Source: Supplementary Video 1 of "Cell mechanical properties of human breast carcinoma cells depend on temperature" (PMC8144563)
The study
The authors use magnetic tweezers to pull on fibronectin-coated superparamagnetic beads (4.5 µm) bound to the surface of cultured human breast cancer cells (MDA-MB-231 and MCF-7), at set temperatures between 25 and 45 °C, with or without drugs against the cytoskeleton, and track the bead to obtain compliance and fluidity.

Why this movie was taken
It is an example measurement on one MDA-MB-231 cell at 25 °C, at the beginning of an experiment; no drug is mentioned for it. Videos from the beginning and end of experiments were also used to judge cell viability. Single greyscale panel, 40-fold magnification, no fluorescent marker. The bead is the small round dark object with a bright centre on the cell; the large dark shape at the bottom is most likely the tweezer needle tip (not labelled), which was placed 20-50 µm from the bead. The protocol is a constant 1 nN force for 2 s, then 2 s without force; the frame interval and the force-on frame are not given. Scale bar 10 µm.

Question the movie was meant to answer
What do the bead and the cell do during and after the force pulse, and what does the cell look like during the measurement?

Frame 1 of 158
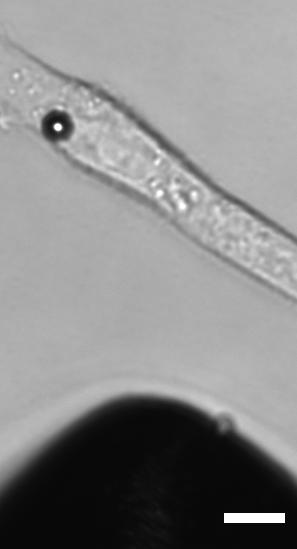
The cell is a living MDA-MB-231 breast cancer cell, stretched into the spindle shape typical of this mesenchymal-like line, and it carries a magnetic bead through which its mechanics will be tested. Fibronectin on the bead is a ligand for integrins, and in other work bound integrins recruit talin and vinculin, which couple them to the actin cortex. A pull on the bead therefore loads the adhesion, the cortex and the deeper cytoskeleton together. Actin crosslinks and myosin tension resist the pull elastically, while crosslink turnover and filament sliding let the network flow. Creep during the 1 nN pulse should report compliance and fluidity, and recoil afterwards should show how much deformation was stored rather than dissipated.

At this moment the bead sits over the cell body, close to the margin facing the probable needle tip, which lies roughly 45 µm away. The margin beside it shows no drawn-out tether or bulge, so the cell is probably still unloaded, though one frame cannot establish that. The smooth oval region next to the bead is probably the nucleus, with refractile granules, likely vesicles or lipid droplets, clustered beyond it. The cell has intact, smooth edges without blebs, consistent with viability.

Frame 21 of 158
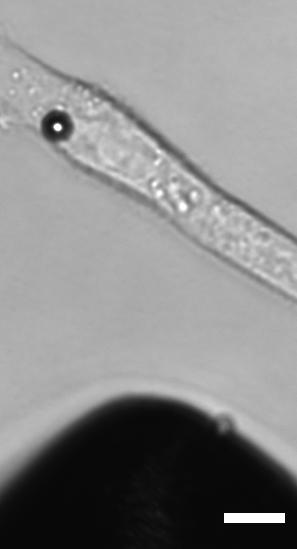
The cell holds the bead in place over these frames, with no creep toward the probable needle and no bulging of the margin beside it. The probable nucleus also keeps its position. This strengthens the earlier reading that the cell is still unloaded, since a 1 nN pull on a soft cortex would be expected to displace the bead visibly. A very stiff attachment under force would look similar, and only a later jump can rule that out.

The bead's attachment, probably integrins linked to cortical actin, confines it to within about 0.02 µm, so the baseline is flat enough to reveal even small creep. The cytoplasm is less quiet. Most granules beyond the nucleus shift by no more than about 0.1 µm, but one small dark granule there travels roughly half a micrometre toward the nucleus. It moves without its neighbours and while the bead rests, so this is the cell's own motion, probably motor-driven transport or active stirring of the cytoplasm, rather than a response to force.

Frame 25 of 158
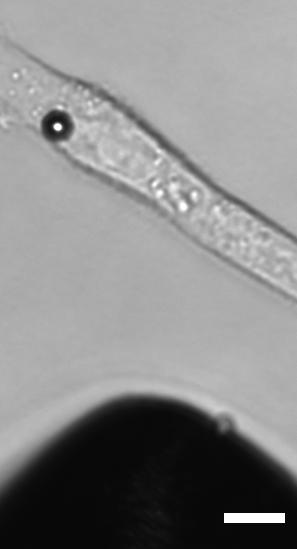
The cell did not visibly change over these four frames: the bead stays seated beside the margin, and that margin shows no bulge toward the probable needle tip. The resting baseline simply continues, with no sign yet that force has reached the cell.

Most granules beyond the nucleus keep their spacing, and the dark one that had been travelling gains less than 0.1 µm, too little to distinguish from jitter in so short an interval. Such organelles are often held by the crowded cytoskeletal network between motor-driven runs, and 25 °C probably slows the motors further. Because single granules wander on their own, one of them moving would say little about force. A shared displacement of the nucleus and several granules in step with the bead would show the pull reaching into the cytoplasm, whereas bead movement alone would point to mainly local deformation of the cortex.

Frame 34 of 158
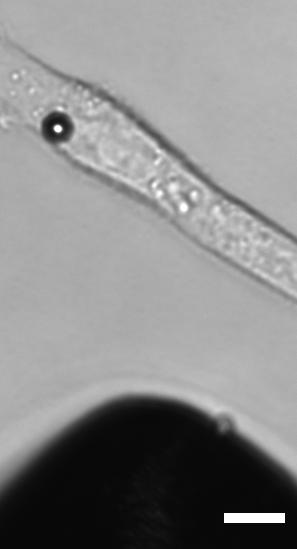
The cell has begun to yield to the magnetic pull. After holding still through frame 32, the bead moves about 0.15 µm toward the probable needle tip in a single frame and has shifted about 0.26 µm by frame 34. This is more than ten times its resting jitter and lies in the direction of the expected force, so the unloaded baseline ends between frames 32 and 33.

So abrupt a first step probably reflects the fast, largely elastic part of the response, with actin filaments and their crosslinks stretching and realigning. Crosslinks that slip would let the network begin to flow, and the bead rolling or peeling on its integrin bonds could also contribute. The probable nucleus moves by no more than a few hundredths of a micrometre, near the limit of what can be resolved, and the nearby margin keeps its outline. Deformation so far is therefore mainly local to the bead's adhesion and the cortex beneath it. Recoil after the pulse would help show how much of it is elastic.

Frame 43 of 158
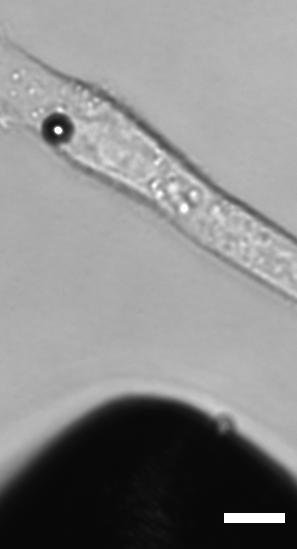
The cell keeps yielding under the pull, which confirms that the shift at frame 34 was the start of creep. The bead moves about another 0.24 µm toward the probable needle tip, gradually and without a jump, so its total displacement is now about half a micrometre. A purely elastic cortex would reach its new position almost at once and stop. Continued movement, if the force is constant, means the load-bearing network is also flowing, probably as actin crosslinks unbind and rebind and filaments slide.

The absence of sudden steps argues against large-scale rupture of the integrin bonds, although slow rolling or peeling of the bead remains possible. The surroundings now follow slightly. The margin beside the bead and the near side of the probable nucleus shift about 0.08 µm toward the needle, and the far side of the nucleus only about 0.03 µm, while the cell body farther away stays put. The strain therefore spreads through the cytoskeleton but fades within several micrometres, with substrate anchorage probably taking up the load. The margin gives no sign of damage from the pull.

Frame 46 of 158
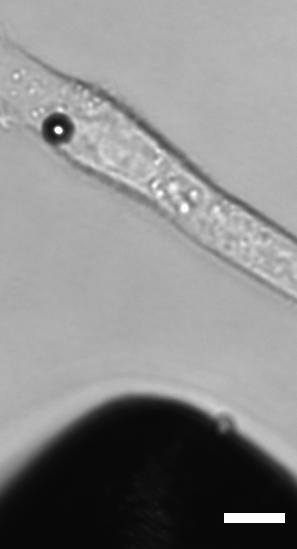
The cell continues to yield, but by so little over these three frames that the step is close to jitter. The bead gains about 0.04 µm toward the probable needle tip, with no recoil. That is about half of what the average rate since frame 34 would have added, so creep may be slowing, although three frames are too few to establish it. The lack of recoil suggests that the pull is still on, because releasing the force should let stretched actin and its crosslinks draw the bead back at least partly.

In similar magnetic-tweezer measurements at 37 °C, creep of MDA-MB-231 cells under constant force followed a weak power law, fast at first and then ever slower (PMC7417586), as expected if crosslinks and filaments relax over a wide range of timescales. The near side of the probable nucleus keeps its slight shift, so the deformation remains mainly local, with a small part passed on to the surroundings.

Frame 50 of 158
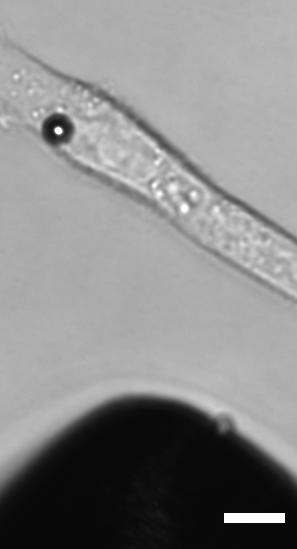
The cell is still under load and yields more slowly than at first. The bead gains only about 0.04 µm toward the probable needle tip over these four frames, with no recoil. At the rate between frames 34 and 43, the seven frames since then should have added nearly 0.2 µm, but the bead has moved about 0.08 µm, so the slowdown suspected at frame 46 is now well supported.

Probably the quickly rearranging crosslinks have already slipped, leaving the load on longer-lived crosslinks and taut filaments that relax slowly. Active strengthening could also contribute: in other cells, pulled integrin adhesions stretch talin, which recruits vinculin and more actin, but this often takes seconds or longer, and the bead's position alone cannot separate it from passive slowing. The probable nucleus follows by less than a tenth of a micrometre on its near side, so the strain remains mainly local to the bead.

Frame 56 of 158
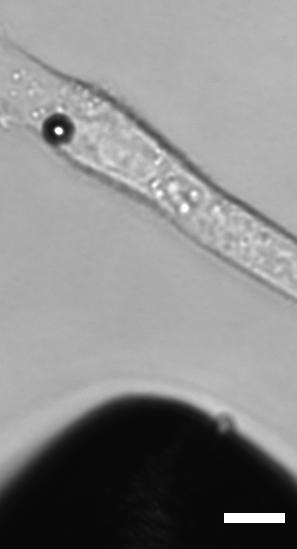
The cell keeps flowing slowly under the load and has not reached a standstill. The bead advances about 0.08 µm over these six frames and about 0.16 µm since frame 43, whereas the rate between frames 34 and 43 would have added about 0.34 µm by now. Creep has therefore slowed to about half its earlier rate. If the force is constant, fast relaxations in the network beneath the bead have probably been used up, and slower crosslink unbinding now passes load from one part of the actin network to the next.

This steady forward movement also shows that the pull is still on, since a bead released from force should not keep advancing. The path now bends a little along the cell's length, perhaps because the needle tip lies off to that side or because the cortex is easier to shear that way. The margin beside the bead has shifted about 0.11 µm and the near side of the probable nucleus about 0.09 µm toward the needle, so the deformation spreads slightly further while staying strongest at the bead.

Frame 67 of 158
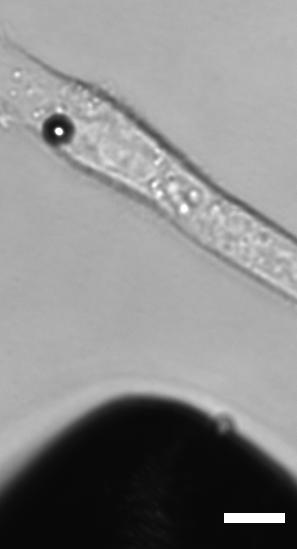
The cell goes on yielding, ever more slowly: over these eleven frames the bead gains about 0.065 µm toward the probable needle tip and is now about 0.72 µm from its resting place. Elastic stretch has therefore not fully balanced the pull. Long-lived crosslinks in the cortex are probably still letting go one by one, each passing load to its neighbours, so flow continues far more slowly than in the first frames of creep. This fits the decelerating, power-law-like creep measured in MDA-MB-231 cells at 37 °C (PMC7417586).

The bead does not drift back, which shows that the force is still on. The near side of the probable nucleus remains about 0.1 µm toward the needle and its far side only about 0.03 µm, so strain dies away across the nucleus. On the opposite margin, a very faint arc has become visible just outside the cell edge, perhaps a thin ruffle or a small bleb. Its contrast is too low to identify, and nothing links it to the pull.

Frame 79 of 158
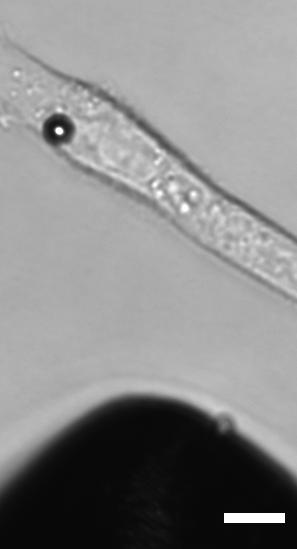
The cell has just been released from the pull. Its slow creep continues through about frame 78, adding roughly 0.06 µm, so the bead reaches a peak displacement of nearly 0.8 µm toward the probable needle tip without ever reaching a plateau. In the current frame the bead drops back by about 0.1 µm, several times its jitter and in the direction opposite to the pull. The force therefore probably ended between frames 78 and 79.

Taut actin filaments and surviving crosslinks are now probably releasing their stored energy and drawing the bead back against the drag of the crowded network. Deformation from crosslink slippage, or from bead rolling, would not be recovered. One or two granules right beside the bead, on the side away from the nucleus, had shifted about 0.4 µm along the cell toward it late in the pull. They may have been dragged by the strained cytoplasm, although they also wander without force.

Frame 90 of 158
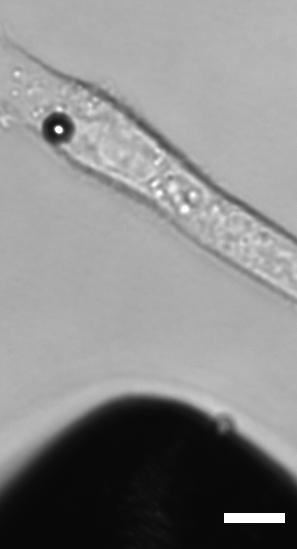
The cell is recoiling, which confirms that the pull ended between frames 78 and 79. The bead returns about another 0.26 µm away from the probable needle tip, some 0.16 µm of it by frame 83 and the rest more slowly. If onset and release mark the 2 s pulse, each frame lasts about 0.04 s and the fast phase took only about 0.2 s.

The fast phase probably comes from taut actin filaments and surviving crosslinks giving back stored elastic energy, limited by viscous drag from the cytoskeletal network and cytosol. The slower phase probably reflects crosslinks that must let go before the network can relax. About 40% of the peak displacement has been recovered so far, and the rest may still relax or may have been dissipated by crosslink slippage or bead rolling. The near side of the probable nucleus and the margin beside the bead give back part of their small shifts, and the granules beside the bead slip back by a few tenths of a micrometre. The surrounding cytoplasm therefore springs back with the cortex.

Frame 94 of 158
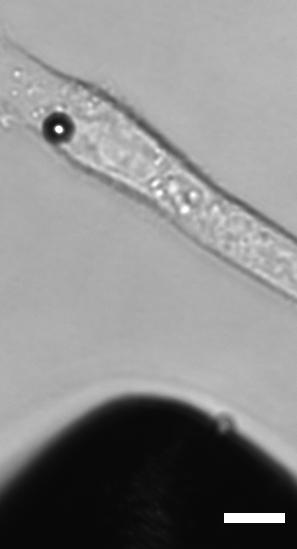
The cell's recoil has slowed so much that the bead shows almost no change over these four frames. It remains short of its starting position by nearly 60% of the peak displacement. If the pull lasted from about frame 32 to 78 and that was the 2 s pulse, this interval covers only about 0.2 s, so slow recovery could continue unseen.

The most quickly released elastic energy has evidently been spent. Further return probably depends on slower steps: crosslinks that re-formed while the network was stretched would hold it in its new shape until they unbind. Permanent slippage or bead rolling would leave the same offset, so the later part of the force-free period is needed to separate delayed recovery from true flow. Beyond the nucleus, two neighbouring granules hop together by about 0.15 µm while others beside them stay. Coming about half a second after release and not shared by the nucleus, this is more likely the cell's own organelle motion than recoil. There is no visible sign of injury after the pull.

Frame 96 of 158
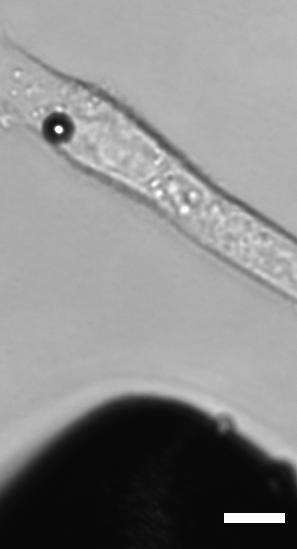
The cell itself shows no resolvable change over these two frames: its bead keeps the partial offset left by the fast recoil, and the probable nucleus and margin stay in place. The new event is outside the cell. At frame 95 a dark, rounded object with a faintly lighter centre has appeared on the flank of the probable needle tip, where it stays. It resembles the cell's bead and is probably a loose magnetic bead captured by the needle, which supports the needle's identity.

The capture comes about 0.7 s after the force appears to have ended, so the needle may still attract beads weakly. Water barely resists a free bead, and a few piconewtons, under a hundredth of the 1 nN pull, would carry one several micrometres within a frame. In a closely related set-up the leftover magnetisation of the core is actively cancelled (PMC7417586), so any residual pull is probably small. The cell-bound bead does not advance, so its cortex shows no renewed loading, but a weak pull could still contribute to the unrecovered offset.

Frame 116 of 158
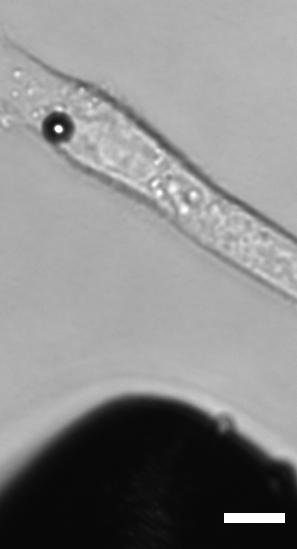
The cell has entered the slow part of its recovery. Its bead drifts back by about 0.08 µm over twenty frames, away from the probable needle tip, and keeps about 45% of its peak displacement. If frames 32-78 were the 2 s pulse, this interval lasts nearly 0.9 s and ends about 1.6 s after release, so delayed recovery is real but far slower than the initial snap-back.

A slow return would fit re-formed crosslinks unbinding one by one and letting stretched actin relax, with myosin tension perhaps helping. The remaining offset probably reflects network flow or slight bead rolling, and a weak residual pull still cannot be excluded. The bead does not advance, so renewed strong loading is unlikely.

From about frame 108 a granule beside the margin facing away from the needle becomes steadily more refractile. It is probably being moved into the focal plane by the cell's own transport, because the features around it do not sharpen with it. The probable nucleus stays in place and no contraction is visible.

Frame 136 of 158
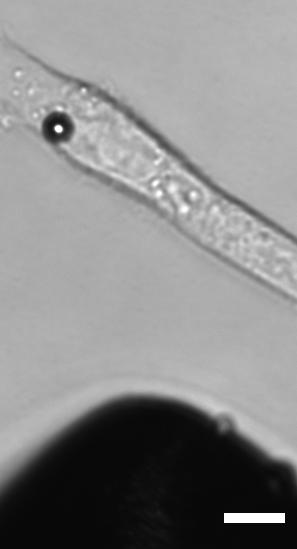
The cell's recovery has nearly stalled: the bead returns by only about 0.02-0.03 µm over these twenty frames, and no second creep begins. If frames 32-78 were the 2 s pulse, the cell is now about 2.5 s past release, beyond the nominal 2 s force-free period.

About two fifths of the peak displacement persists. If the network responded linearly, with the same roughly 0.3-power law as its creep, only about a fifth should remain by now. The excess suggests lasting change, probably from actin crosslinks that slipped and re-formed in the stretched network, or from the bead rolling slightly on its integrin bonds. A weak residual pull would look similar. Reviewed bead experiments likewise report fast partial recovery followed by slow, incomplete relaxation through plastic change (PMC8061695).

The granule beside the far margin goes on brightening, and others near the bead wander by 0.1-0.2 µm, so organelle motion continues while the probable nucleus stays put. The cell shows neither delayed contraction nor rounding, which fits viability, although a few seconds cannot establish it.

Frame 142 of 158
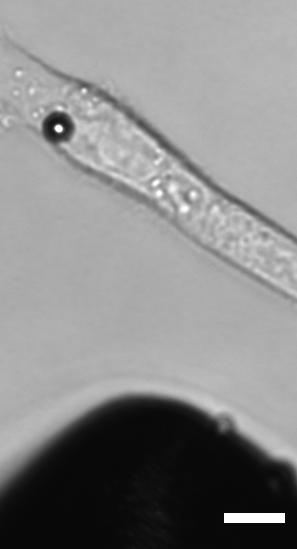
The cell did not visibly change over these six frames: the bead keeps its remaining offset toward the probable needle tip, with neither further return nor renewed creep, and the probable nucleus and the margin beside it stay in place. If frames 32-78 were the 2 s pulse, this interval lasts only about 0.3 s and ends about 2.8 s after release.

Such stillness does not prove that recovery is complete. Where creep follows a power law, recovery also slows continually, so little movement would be expected in so short a time this late. Long-lived actin crosslinks could still be relaxing below the few hundredths of a micrometre that can be resolved. The bead has also stayed seated on the cell throughout loading and release, so its bonds, probably integrins, have held overall, although replacement of individual bonds or slight rolling would go unseen.

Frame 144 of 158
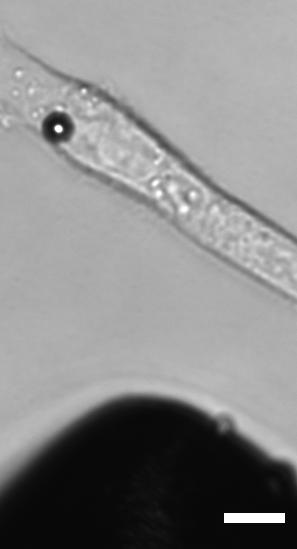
The cell did not visibly change over these two frames: the bead keeps its remaining offset toward the probable needle tip, and the nucleus, granule cluster and smooth margin hold their places. If frames 32-78 were the 2 s pulse, the interval is less than a tenth of a second, so even an ongoing slow recovery would move the bead far less than can be resolved.

The stillness therefore adds little about whether the offset is permanent. It does show no abrupt event, such as sudden detachment of the bead's probable integrin bonds, a renewed strong pull or a local contraction of the cortex. The actin network beneath the bead is probably still exchanging crosslinks and filaments, but this turnover produces no visible net movement here.

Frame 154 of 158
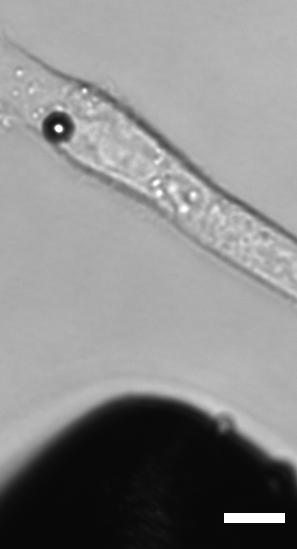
The cell did not visibly change over these ten frames: the bead keeps its remaining offset toward the probable needle tip, and the probable nucleus and the granule cluster beyond it hold their places. If frames 32-78 were the 2 s pulse, the interval is about 0.4 s and ends about 3.3 s after release.

More telling is that the bead has returned by only about 0.03 µm since frame 116, a stretch nearly as long as the pull itself, and by nothing resolvable since frame 136. Elastic energy still stored in the actin network is therefore either small or released too slowly to see, probably held by re-formed crosslinks. This favours a substantially dissipated remainder, from network flow or slight bead rolling, over rapid delayed recovery, though a weak residual pull would also hold the bead forward. The cell shows no rounding, retraction or large bleb. The faint arc outside the far margin persists, too indistinct to identify, so the measurement has left no obvious injury on this short timescale.

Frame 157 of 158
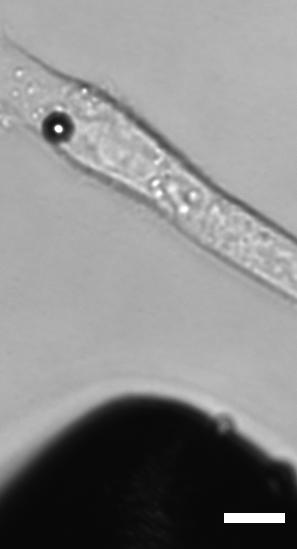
The cell did not visibly change over these three frames: the bead keeps its remaining offset toward the probable needle tip, and the probable nucleus and granule cluster stay in place. If frames 32-78 were the 2 s pulse, this is only about 0.1 s, too short to reveal slow recovery.

As the movie ends, the cell's response reads as decelerating creep, a fast partial recoil, a slower return and then a lasting offset of about two fifths of the peak. The recovered part probably reflects elastic energy stored in taut actin filaments and crosslinks. The offset probably combines network flow with possible bead rolling, though very slow recovery or a weak residual pull cannot be excluded. The near side of the probable nucleus followed the bead by only about 0.1 µm, against nearly 0.8 µm for the bead, and the cell body farther off did not follow, so the test mainly probed the adhesion and nearby cortex. The cell's largely unchanged shape fits viability, but says nothing about slower injury or adaptation.

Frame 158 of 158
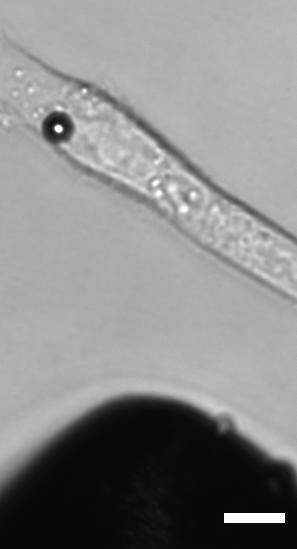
The cell did not visibly change in this final frame: the bead keeps its remaining offset toward the needle tip, and the probable nucleus, granules and margin hold their places. If frames 32-78 were the 2 s pulse, one frame is only about 0.04 s, far too short to show slow crosslink unbinding or cortical flow.

The movie therefore ends with recovery unresolved rather than proven complete. The cell's actin network may still be releasing a little stored strain, but whether the offset would shrink over tens of seconds, or reflects lasting flow, bead rolling or a weak residual pull, cannot be decided here. The loose bead, probably magnetic, also stays on the needle while the cell-bound bead remains seated, consistent with an adhesion, probably through integrins, that withstood the test.

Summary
The MDA-MB-231 cell behaves as a viscoelastic body with a probably integrin-held bead on its surface. Taut actin filaments and crosslinks probably store elastic energy, while crosslink slippage or bead rolling dissipates the rest. The bead rests within about 0.02 µm through frame 32, jumps 0.26 µm toward the needle tip by frame 34, reaches 0.5 µm at frame 43 and creeps ever more slowly to nearly 0.8 µm at frame 78, without a plateau. It falls back to about 0.55 µm by frame 83 and 0.35 µm by frame 116, then levels off near 0.32 µm, about two fifths of the peak. If frames 32-78 are the 2 s pulse, the movie runs at about 23 frames per second and ends about 3.5 s after release.

The surroundings follow slightly: the margin beside the bead and the near side of the probable nucleus move about 0.1 µm, the far side of the nucleus about 0.03 µm, and the more distant cell body not measurably. Individual granules wander before, during and after the pull.

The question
The movie answers the question well for this cell. During the pull, the bead creeps with a roughly 0.3-power dependence on time, better described by a weak power law than by approach to a plateau. This agrees with earlier measurements on this line at 37 °C (PMC7417586). Afterwards it recoils quickly, then slowly and incompletely. Throughout, the cell stays spindle-shaped and attached, with no rounding or retraction. A very faint arc outside the margin facing away from the needle could be a ruffle or small bleb. The appearance fits viability but does not prove it.

The force timing is inferred from the bead, because neither force-on frame nor frame interval is given, although the onset and release are sharp to within one frame. A loose bead reaching the needle at frame 95 leaves a weak residual pull possible.

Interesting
First, single granules move on their own. One dark granule travels about 0.8 µm toward the nucleus before the pull begins, and another becomes strongly refractile beside the far margin from about frame 108. This could be motor-driven transport or active cytoplasmic agitation continuing at 25 °C, though focus or thermal motion could contribute. Confidence is good that the movement is real, low about its cause. Track labelled lysosomes with and without nocodazole or ATP depletion, including unpulled cells.

Second, the probable nucleus, within a few micrometres of the bead, follows by only about an eighth of the bead's displacement on its near side and partly returns after release. Some strain therefore reaches it, perhaps through the cytoskeleton. In other cells, pulling on integrin-bound beads deforms chromatin through actin stress fibres (PMC7524734). Confidence is moderate, because the shift is only a few times the jitter. Image labelled chromatin and actin during pulls, with and without disruption of nesprin-SUN links.

Third, the cell keeps about two fifths of the displacement, roughly twice what linear recovery with the same power law would leave. This could mean lasting cortical remodelling, as in other bead experiments with incomplete, plastic relaxation (PMC8061695). Confidence is good that an offset remains but low about its cause. Compare repeated pulses, longer recovery and a demagnetised needle, and use surface-marked beads to detect rolling.

